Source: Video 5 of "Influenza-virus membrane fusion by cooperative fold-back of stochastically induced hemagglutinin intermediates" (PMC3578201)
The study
The authors film individual influenza virions on a supported planar lipid bilayer in a flow cell, drop the pH, and compare viruses with different point mutations in the hemagglutinin (HA), the viral fusion protein.

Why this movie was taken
It is one of a set comparing HA variants at pH 5.5. The virions carry X31-strain HA with glycine 4 of the HA2 chain changed to serine (G4S), with all other genes from the Udorn strain. Virions are labelled with the lipophilic dye R18 at a self-quenching concentration; its fluorescence rises when it is diluted into another membrane (hemifusion, merger of the facing lipid layers). The bilayer contains sialic-acid receptors and carries fluorescein, whose loss of signal marks the pH drop (t0). Low-pH buffer flows throughout, at 23°C. Single greyscale panel; illuminated area about 160 µm across. 91 frames cover t0 to 90 s, so about 1 s per frame; played at 20× actual rate. No clock or scale bar is visible in the first and last frames.

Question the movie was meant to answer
After the pH drop, do the virions' position and brightness change, and if so when and how?

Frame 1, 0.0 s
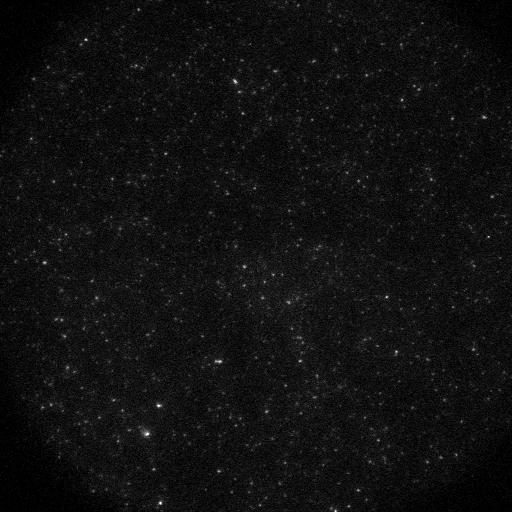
Each spot is probably a single influenza virion, or a small cluster where it is brightest, held on the bilayer by HA heads gripping sialic-acid receptors. Individual HA–receptor bonds are weak, so a virion is held by many at once and can often still roll or drift as bonds break and reform. From other work, HA is a trimer locked in a metastable state, with the fusion peptide at the N-terminus of each HA2 chain tucked into a pocket near the base of the stem. Protons loosen the heads and release the peptides, which insert into the target membrane. HA2 then folds back, and several neighbouring trimers must act together to pull the membranes into hemifusion. Glycine 4 lies within the fusion peptide, so the G4S serine may disturb its packing in the pocket and change how readily it escapes; the movie tests how that affects arrest of motion and the timing of hemifusion.

At t0 the pH has just dropped, and nearly all virions look unfused: hundreds of mostly faint, compact spots, as expected while R18 remains crowded and self-quenched. The brightest, toward the lower left, already has a faint skirt of signal around it that other bright spots lack, so it may have begun hemifusing; the rest could be aggregates or more heavily labelled particles. The spots are round. In the study's film of X31 HA with glycine 4, many spots at t0 are instead streaked along the flow as virions travel during the exposure, so these virions are probably already nearly still, though one frame cannot prove it.

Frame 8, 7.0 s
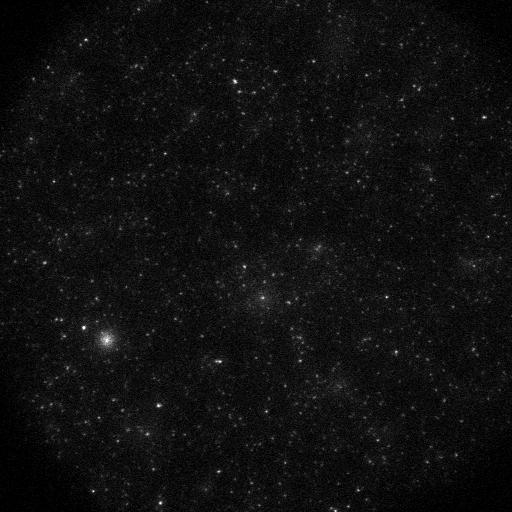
Single virions are now hemifusing, each at its own moment: their outer lipid layer joins the bilayer, and R18 escapes self-quenching as it dilutes outward. Three particles flare within the first second, then dim into broadening haze, as does the particle that was brightest at t0. One near the centre brightens by 4 s, and another jumps from a small spot at 5 s to an intense, haloed one at 6 s, perhaps a cluster or a large, dye-rich virion. Its neighbour jumps from faint to bright at 2 s in the same place but grows no halo, so not every brightening releases dye into the bilayer. The scatter suggests a chance process in which enough neighbouring HAs must extend and insert before one contact can yield.

Almost every other virion stays compact and in place: fewer than 1 in 100 well-resolved spots leave their position within two seconds early on, against about 1 in 6 at t0 with X31 HA carrying glycine 4, whose virions slow to rest over the next 12–16 s. The arrest step is therefore over by t0 here, perhaps because serine lets fusion peptides escape and insert almost at once; tighter receptor binding is another possibility. The fluorescein glow falls by 1 s and then levels, so acidification is quick. R18 does not reveal whether fusion pores open.

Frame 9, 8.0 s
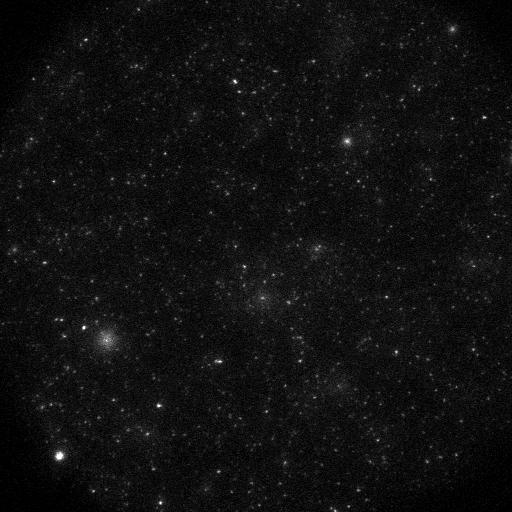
More virions cross into hemifusion within this second, so the HAs at several separate contacts have probably just pulled the membranes together. The strongest flare comes near the lower-left edge of the lit area, where at most a faint spot sat at 7 s. Two spots toward the upper right also brighten sharply and gain slight halos. Because each rises within about one frame, the lipid merger itself looks fast, and the wait for enough HAs to act is probably the slow part. A labelled particle landing from the flow could also appear suddenly; outward spreading of its dye would favour hemifusion.

The virion that flared at 6 s now feeds a wider, dimmer cloud several micrometres across, as expected for R18 diffusing in a fluid bilayer. Its small central spot may be dye still draining or held in the inner leaflet. A bright neighbour beside this cloud stays compact, so one virion's hemifusion does not visibly trigger the next.

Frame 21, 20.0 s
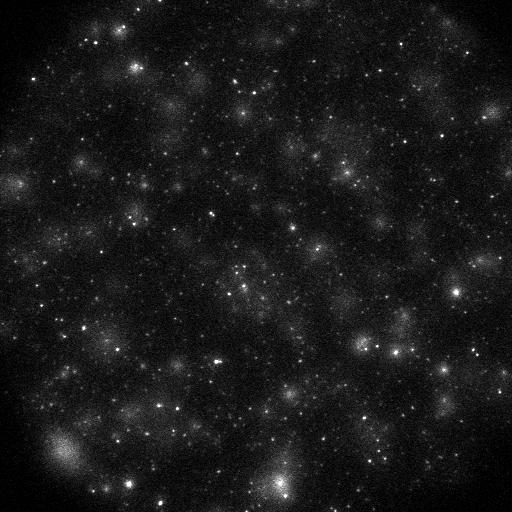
Hemifusion is now speeding up across the whole population. About three haloed flares appear per second between 6 and 12 s, about eleven per second between 12 and 18 s, and by 20 s dozens of clouds dot the bilayer. A rising rate after a lag is not what one random, rate-limiting step would give. It fits several HA trimers having to extend and insert before a contact yields; simulations fitted to other X31 data favour three (PMC4755761). Slow acidification is a weaker explanation, because the fluorescein glow had stopped falling within about 2 s of t0, although fluorescein is too dim at this pH to report the last small step.

The lower-left flare swelled and then dimmed into a cloud over 10 µm wide, which confirms hemifusion rather than a mere landing. Another virion flared by 10 s, and its halo faded around a persistent bright core, perhaps inner-leaflet dye or an unfused partner. Many new sharp spots last for seconds without halos. They sit on an earlier faint spot about as often as haloed flares do, far more than chance, so many are virions dequenching in place through some restricted route; others may be landings. Trackable virions stay in place, and the bright neighbour beside the 6 s cloud is still compact.

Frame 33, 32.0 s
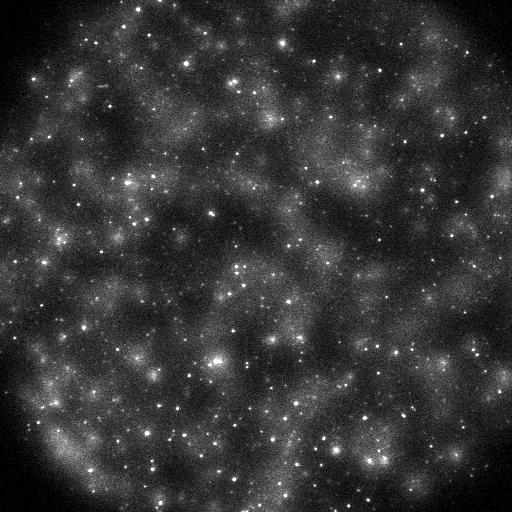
Hemifusion reaches its fastest pace in this interval, and R18 from many virions is merging into a shared pool: total signal climbs more than eight times faster at 24–32 s than at 6–12 s. New flares keep appearing up to 32 s, each swelling and fading within a few seconds while the haze between them rises. Dark patches remain where few virions have fused, because lipid diffusion covers only about 10 µm in this time.

A bright pair below the centre acts as a cluster rather than one virion. One member brightens at 19–20 s, a third spot lights up beside it at 24 s, and the pair flares at 26–28 s, then keeps a halo around bright cores. A tight group near the centre stays in place inside a cloud; two of its members switched on separately, at about 16 and 21 s, again suggesting contacts that act independently.

More sharp spots now persist, probably virions dequenched in place without full release, though landings remain possible. A faint spot at the upper left brightens at 25 s, and signal then runs out from it in a line, filling a fixed 3 µm rod by 28–29 s. That pace suits R18 diffusing along a membrane, so the rod may be a filamentous virion or a lipid tubule lit from one end, rather than a particle that landed whole. Faint, unfused spots look scarcer, but haze also hides them.

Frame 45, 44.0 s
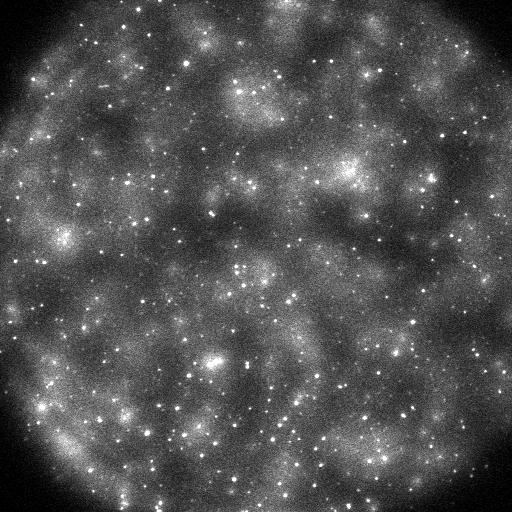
Late virions are still crossing into hemifusion more than 30 s after the pH drop, while R18 already released spreads into an increasingly continuous pool. The pace is past its peak: total signal grows about a fifth more slowly after 36 s than at 30–36 s, as expected once the quickest contacts are spent, though bleaching may contribute. New flares keep arising at separate sites: above the centre at 38 s, right of centre at 40 s and near the left side by 42 s. The flare above the centre joins an older neighbouring cloud, reaching nearly 20 µm across by 44 s. These latecomers probably had to wait longer for enough neighbouring HAs to insert; from other work, more than half of HAs may extend without gripping the bilayer and become useless (PMC4755761), which would lengthen that wait.

The tight central group stays sharp and fixed while a neighbour flares beside it at 36 s, again arguing for independent action at each contact. The rod has not moved either. The cluster below the centre stays intense and haloed through 44 s as its third member grows nearly as bright as the pair, so its virions are probably releasing dye slowly or in succession.

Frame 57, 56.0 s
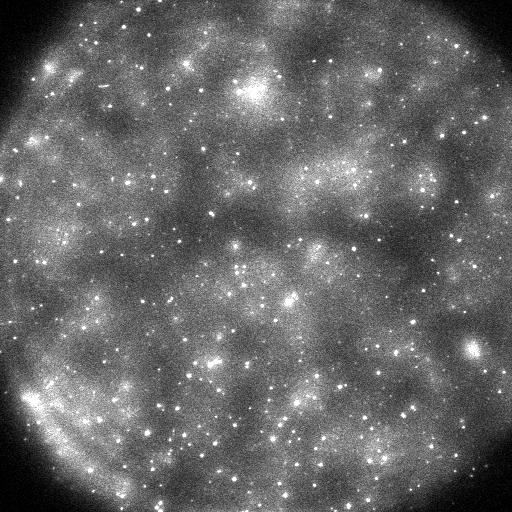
Virions that had not released their dye for most of a minute are still crossing into hemifusion, so the wait for enough neighbouring HAs is broadly spread. A spot near the right edge flares by 54 s and is intense and haloed at 56 s. A close pair just below the centre swells over 52–56 s. Above the centre, a compact spot inside the cloud released at about 38 s erupts at 48–50 s. This virion has been in place since t0 and brightened without a halo at 18–20 s, so it stayed attached, perhaps partly dequenched, for nearly 30 s before its lipids poured out. Its neighbour's R18 spreading around it did not set it off at once, which again points to independent contacts.

Older clouds at the left and right of centre fade as their R18 joins the pool, and the cluster below the centre loses about a third of its excess glow while its cores remain bright. The tight central group and the rod stay fixed and sharp. Many compact spots remain; some may hold too few productive HAs, but R18 alone cannot show that.

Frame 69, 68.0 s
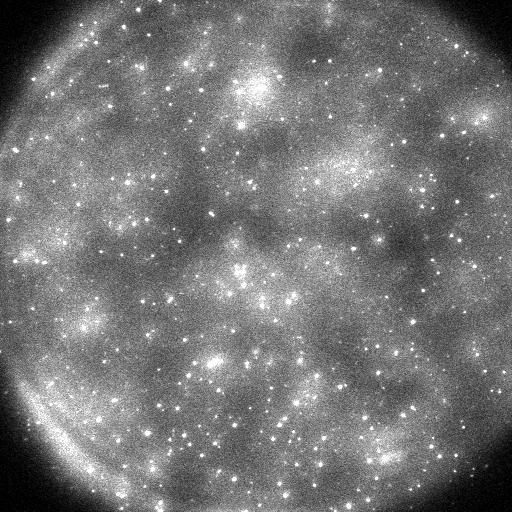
Hemifusion is still being reached more than a minute after the pH drop, by virions that had kept much of their R18 until now. A compact spot at the upper right brightens at 58 s, flares by 60–62 s and is a dim cloud by 68 s; its dye release is brief compared with its wait. On the left, the bright neighbour of the 6 s cloud flares at 61–62 s, throwing out its main halo nearly a minute after it first brightened at 2 s; a neighbour at its side follows within a few seconds. Another contact yields near the left edge by 66 s. The tight central group, compact since the early clouds and now showing a fourth member, brightens and blurs around 64–66 s, so at least one member was probably waiting for enough HAs rather than permanently inactive.

The 56 s flare near the right edge loses most of its intensity within about 4 s, while the cloud above the centre persists for some 18 s, perhaps fed by a cluster. Many compact virions remain in place.

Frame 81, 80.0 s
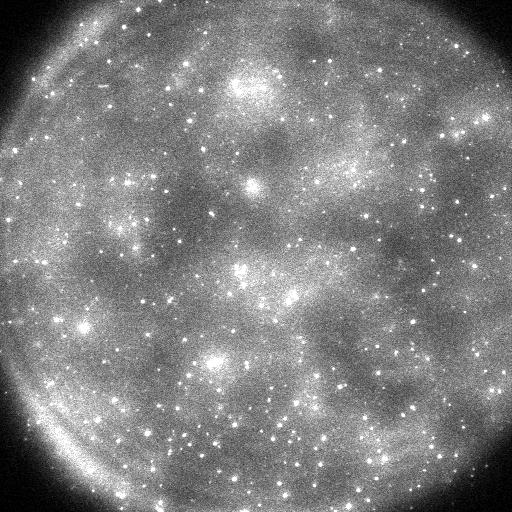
Hemifusion is still breaking out one contact at a time at 80 s, so some HA patches need well over a minute at pH 5.5 to assemble enough inserted trimers. A close pair above the centre stays compact through 72 s, begins to blur at 74 s, flares by 76 s and has a broad halo by 80 s; an adjacent particle had released its dye at 41–42 s without setting the pair off. On the left, the particle that flared at 61–62 s flares again from the same spot at 79–80 s. A single virion would be expected to empty once, so this is probably a cluster whose members yield in turn, or a narrow connection that reopened.

Release from each contact varies. The spot beneath the large upper cloud disperses by about 72 s and leaves almost no core, suggesting that most of its visible R18 could escape. That cloud itself persists, some 30 s after its eruption, and its brightest part shifts, strengthening the case for a cluster whose members release in succession. The cluster below the centre, which first flared at 26 s, also brightens again around 74–76 s.

Many compact virions and the rod remain in place, so low pH has not released them from the bilayer.

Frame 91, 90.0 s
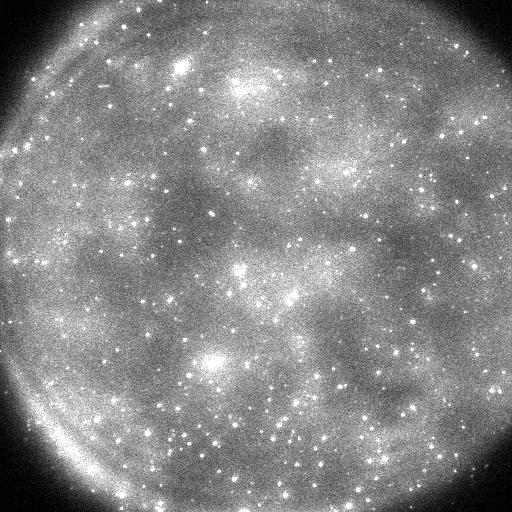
Hemifusion continues to the end of the movie, but much more slowly: total signal grows about a fifth as fast as at its peak around 24–36 s, so few ready contacts seem to be left, though bleaching may contribute. Some HA patches are only now gathering enough inserted trimers to merge the lipid layers. A virion at the upper left, compact at 80 s and still small at 88 s, is intense and haloed at 90 s. Smaller flares come and go beside the large upper cloud around 87–88 s and below the centre around 85–88 s.

R18 leaves some contacts quickly: the flare on the left fades within about 5 s, and the pair above the centre shrinks to weak cores by 87–90 s. The cluster below the centre fades only slowly, more than a minute after its first flare at 26 s, which suits several virions releasing in succession.

About nine in ten of the brighter t0 spots still have a spot at the same position, and the rod has not moved. Overall, virions stay put while R18 brightens, spreads and dims at widely scattered times after a lag. Whether the remaining spots are slow, inactive or partly drained is unresolved.

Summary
Each virion is held on the bilayer by many weak HA–receptor bonds. From other work, low pH makes HA release its fusion peptides, insert them into the target membrane and fold back, and several neighbouring trimers (probably three for X31 HA, PMC4755761) must act together to merge the facing lipid layers. R18 then dilutes and brightens as it spreads.

At 0 s nearly all virions are faint, compact and already still, although one bright particle was probably already hemifusing. A few flare within the first seconds, and scattered events follow at 6–12 s. After about 14 s hemifusion accelerates, with dozens of dye clouds by 20 s. Total R18 signal grows fastest at about 24–36 s as clouds merge into a patchy shared pool, then slows to about a fifth of that rate by 84–90 s. New contacts continue to yield through 56, 68, 80 and 90 s, some within older clouds, so neighbours appear to act independently. The lag and broad spread of waits suit the gathering of several active HAs at each contact. The fluorescein glow levels within about 2 s, so slow acidification is unlikely to explain the lag.

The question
The movie answers this for both. Position hardly changes: fewer than 1 in 100 well-resolved spots leave their place within the first 2 s, and about nine in ten of the brighter t0 spots still have a spot in the same position at 90 s. In the film of X31 HA with glycine 4, about 1 in 6 moves in its first 2 s and most stop over some 12–16 s. Udorn HA shows the same split: still with its natural serine, mobile at first with glycine. So virions with serine 4 are arrested by t0, perhaps because fusion peptides insert almost at once; earlier motion was not filmed, and tighter receptor binding is not excluded.

Brightness changes virion by virion: each stays dim, brightens within about one to a few seconds, develops a spreading halo and dims over seconds, or longer in probable clusters. Onset ranges from the first second to 90 s; 8, 20, 44, 68 and 90 s show this. Total release is fastest at 24–36 s here, against roughly 50–80 s with glycine 4, so serine probably speeds hemifusion, though this rests on one field each.

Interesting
1. Many sharp spots brighten without a halo, most noticeably at 12–30 s, and about half sit where a faint virion already was, far above chance. Two of them, bright from 2 s and about 20 s, burst into haloed flares some 30–60 s later. R18 may dequench through a restricted connection before full release; other spots may be landings. Confidence is moderate for brightening in place and low for its cause; a content dye would help separate these.

2. A rod about 3 µm long fills with signal from one end between 25 and 28–29 s and then stays fixed to 90 s. The pace suits lipid diffusion, so R18 may be running along a filamentous virion or a lipid tubule. Confidence is moderate for the filling and low for the rod's identity; correlative electron microscopy would test this.

3. Dye release varies: some flares fade within 4–5 s, one particle on the left flares at 61 s and again at 79 s, and the cloud above the centre lasts about 40 s after its eruption near 50 s. Clusters releasing in succession seem likely, but narrow hemifusion connections could also slow escape. Confidence is moderate for the variation and low for its cause; sparser virions, faster imaging and a content dye would help.

